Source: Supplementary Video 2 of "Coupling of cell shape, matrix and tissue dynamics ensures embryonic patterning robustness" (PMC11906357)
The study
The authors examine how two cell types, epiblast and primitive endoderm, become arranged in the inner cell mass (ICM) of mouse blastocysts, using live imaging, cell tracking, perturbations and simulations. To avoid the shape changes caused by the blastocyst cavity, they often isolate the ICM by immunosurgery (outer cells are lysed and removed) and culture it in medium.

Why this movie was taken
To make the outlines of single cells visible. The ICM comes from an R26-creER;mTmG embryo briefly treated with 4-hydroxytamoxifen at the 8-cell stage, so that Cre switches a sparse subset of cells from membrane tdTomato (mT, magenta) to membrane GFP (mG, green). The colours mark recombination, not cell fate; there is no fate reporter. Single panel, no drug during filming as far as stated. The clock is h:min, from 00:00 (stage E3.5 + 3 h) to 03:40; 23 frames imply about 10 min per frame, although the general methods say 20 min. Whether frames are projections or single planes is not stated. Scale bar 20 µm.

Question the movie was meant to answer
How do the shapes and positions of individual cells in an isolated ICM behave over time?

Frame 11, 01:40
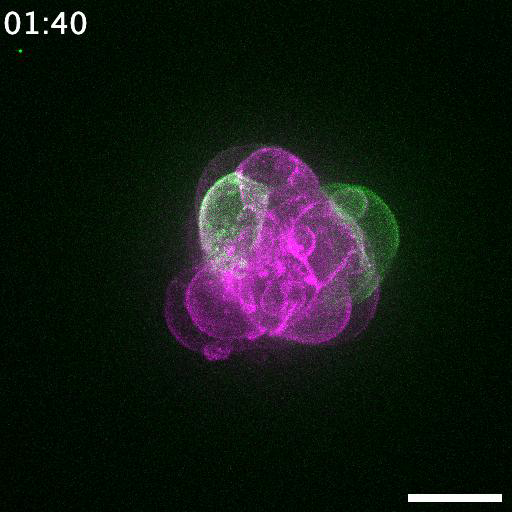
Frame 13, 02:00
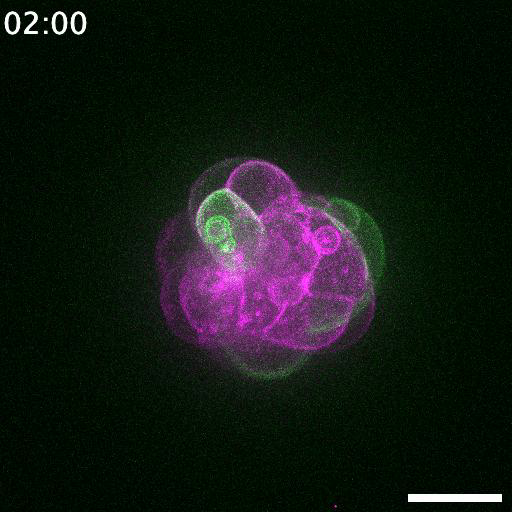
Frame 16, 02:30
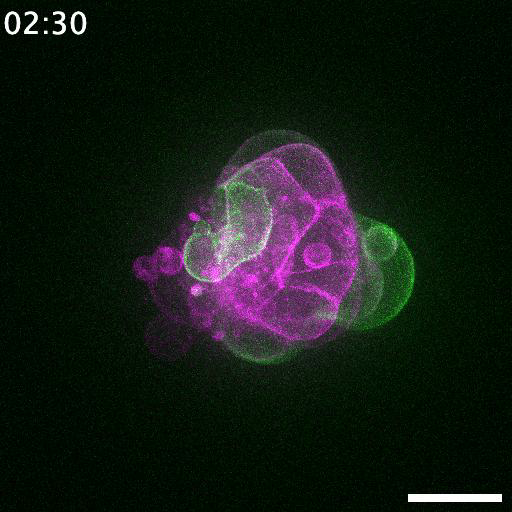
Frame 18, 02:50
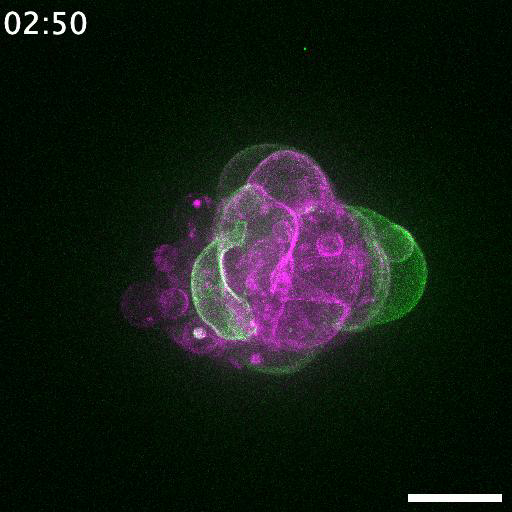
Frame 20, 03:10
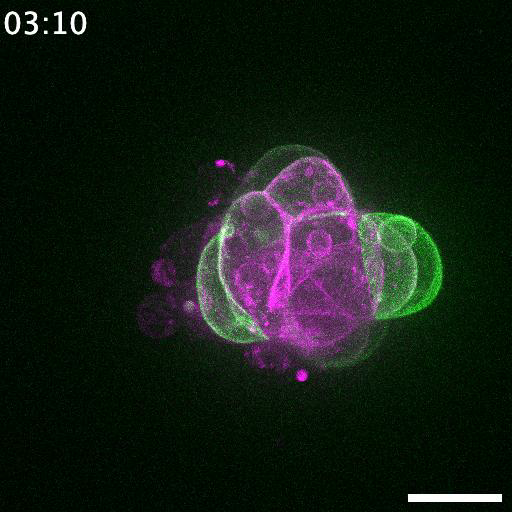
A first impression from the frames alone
The mG cell moves into the place left by a fragmenting mT neighbour: possible gap filling. Seen: the mT domes on this flank are hazy at 02:00-02:10 and are replaced by round bodies at 02:20. At the same time the adjacent mG cell sprouts lobes. At 02:30 its largest lobe points to that flank, and by 02:40-02:50 most of its mG lies there, wrapped around an mT neighbour. The order (neighbour lost, lobes, directed lobe, bulk shift) suggests that losing a neighbour frees contact area or confinement and lets the cell advance. Known: in epithelia, cells next to a dying cell often close the space. Inference: in this small cluster, cell death itself could drive a position change that might be mistaken for fate sorting. Roll in depth, or two overlapping mG cells, could mimic the shift.

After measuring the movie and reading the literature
Cell slides into spot where neighbour broke up
In one isolated mouse inner cell mass, one green-labelled surface cell shifted about 15 micrometres in 40 minutes into the place where neighbouring cell outlines had just been replaced by round debris-like bodies, but this single event cannot show that losing the neighbours caused the move.

The tests that would show cause (ablation, a death reporter, z-stack tracking) cannot be run on this file. What follows is one event, in one cell of one movie. The observation stands; the proposed cause does not follow from it.

Until 01:50 two mT domes with clear outlines sit on the lower-left flank. They become hazy at 02:00-02:10, and from 02:20 round, bright-rimmed bodies lie there instead. Compact bodies on that side number 0 in frames 12-14 and 2, 3 and 5 in frames 15-17. Fragmentation is the natural reading, but edge sharpness gave no decisive support, some bright material was there before, and immunosurgery can leave damaged cells.

The adjacent mG cell becomes compact, blebs, puts a large lobe toward the flank at 02:30 and is a crescent by 02:50. Relative to the translation-aligned cluster it moved 14.8 and 15.0 µm in the windows starting at 02:10 and 02:20. Windows starting at frames 4-10 gave 3.1-6.8 µm, and those after the event at most 4.2 µm. The crescent falls on the footprint of the lost domes. Drift in the plane is excluded. Roll in depth is not: two landmarks disagree with the alignment by about 10 µm horizontally. But vertical residuals of four landmarks are under 2 µm while the cell goes 13-14 µm downward.

The proposed order, neighbour lost and then lobes, is weak. The cell was rounding by 01:50-02:00 and small blebs appear at 02:00-02:10, before any round body is visible. The haze might be early neighbour damage, so 10 min sampling cannot settle it. Of two mG cells seen to bleb and then spread, the other did so at 00:00-00:30 without debris beside it. A dying neighbour is therefore not needed for blebbing and spreading. PrE precursors are known to bleb, and mitotic rounding could look similar.

I favour an intrinsic rounding and respreading episode that used space opened by fragmentation (about 45%), with death permissive rather than the trigger.

Fig. 2a shows exactly these frames as shape changes in a surface cell, and the text links flattening to reaching the surface. The bodies are visible but not discussed, and the cell had been a broad margin dome an hour earlier. The paper's PrE conclusion rests on separate immunostaining, untouched by this.

The nearest opened paper on dead cells reports engulfment by blastocyst neighbours; I found no ICM gap filling. Laser removal of one surface cell in sparsely labelled ICMs, with nuclear and caspase reporters and z-stacks every 2-3 min, would decide.

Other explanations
1. Gap filling triggered by neighbour loss (about 20%). For: place, time and lobe direction match. Against: 1 of 2 episodes only, and blebs come early. The dome haze at 02:00-02:10 could still put neighbour damage first; 10 min sampling cannot settle the order.
2. Intrinsic flattening of a PrE-like surface cell, as the paper presents it, with no role for the gap (about 12%). For: PrE flattening and blebbing are documented. Against: no fate marker here, and the cell was already a broad margin dome at 00:30-01:30, so this is not simply first arrival at the surface.
3. Mitosis as the source of the rounding (a sub-case of the best explanation). For: rounding, blebs, two lobes and respreading in about 60 min. Against: no nuclear label and no clear equal pair of bright mG daughters; green/red ratio inconclusive.
4. Cluster roll in depth, or overlap of two mG cells (about 18%). For: landmarks differ in horizontal motion by about 10 µm, and contours overlap. Against: their vertical residuals are under 2 µm while the cell goes 13-14 µm down, and it changes shape by lobes. Depth rotation about other axes was not measured.
5. Immunosurgery debris that swung into view, the domes not having died (about 5%). For: bright material was there earlier and the protocol lyses outer cells. Against: bodies rise from 0 to 5 in 30 min as the domes lose their outline.

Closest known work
Nearest for the cell: PMC11906357 (source, opened). Same cell and frames, reported as flattening; the fragmenting flank and the displacement into it are not described.
Nearest for the mechanism: PMC8085119 (opened in passages). Dead cells in mouse blastocysts are engulfed by neighbours (20-26% of TUNEL nuclei) or extruded (about 10%). Same: healthy neighbours respond to dead cells. Differs: fixed blastocysts, engulfment, not a live surface cell moving into the place.
PMC8896887 (opened in passages): PrE precursors bleb more than epiblast precursors, also in ICM aggregates. Differs: no link to a dying neighbour in the passages read.
PMC5120222 (opened in passages): dead cells left out of counts; no neighbour response in the passages read.
Seven searches found no ICM gap filling. Left as new: one unconfirmed co-occurrence of neighbour fragmentation and lateral cell movement on an isolated ICM. Gap closing in epithelia is established knowledge, not looked up here.

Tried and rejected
In-plane drift as full cause: rejected by alignment. Repeated frames and saturation: no sign. Single-landmark tracking: ring match poor (0.46 at frame 15), and the lower-right mT patch moved against the alignment horizontally; kept as evidence for some roll. Low-threshold mG segmentation took in faint neighbouring contours; at threshold 105, some frames, such as 17 and 23, still include part of the upper contour. Edge sharpness as a sign of fragmentation: not decisive, it recovers and a control sector also falls. Flank mean red and left-edge position: uninformative. Green/red ratio for a daughter cell: inconclusive. Repeat in nuclear movies: no membranes, no verdict.

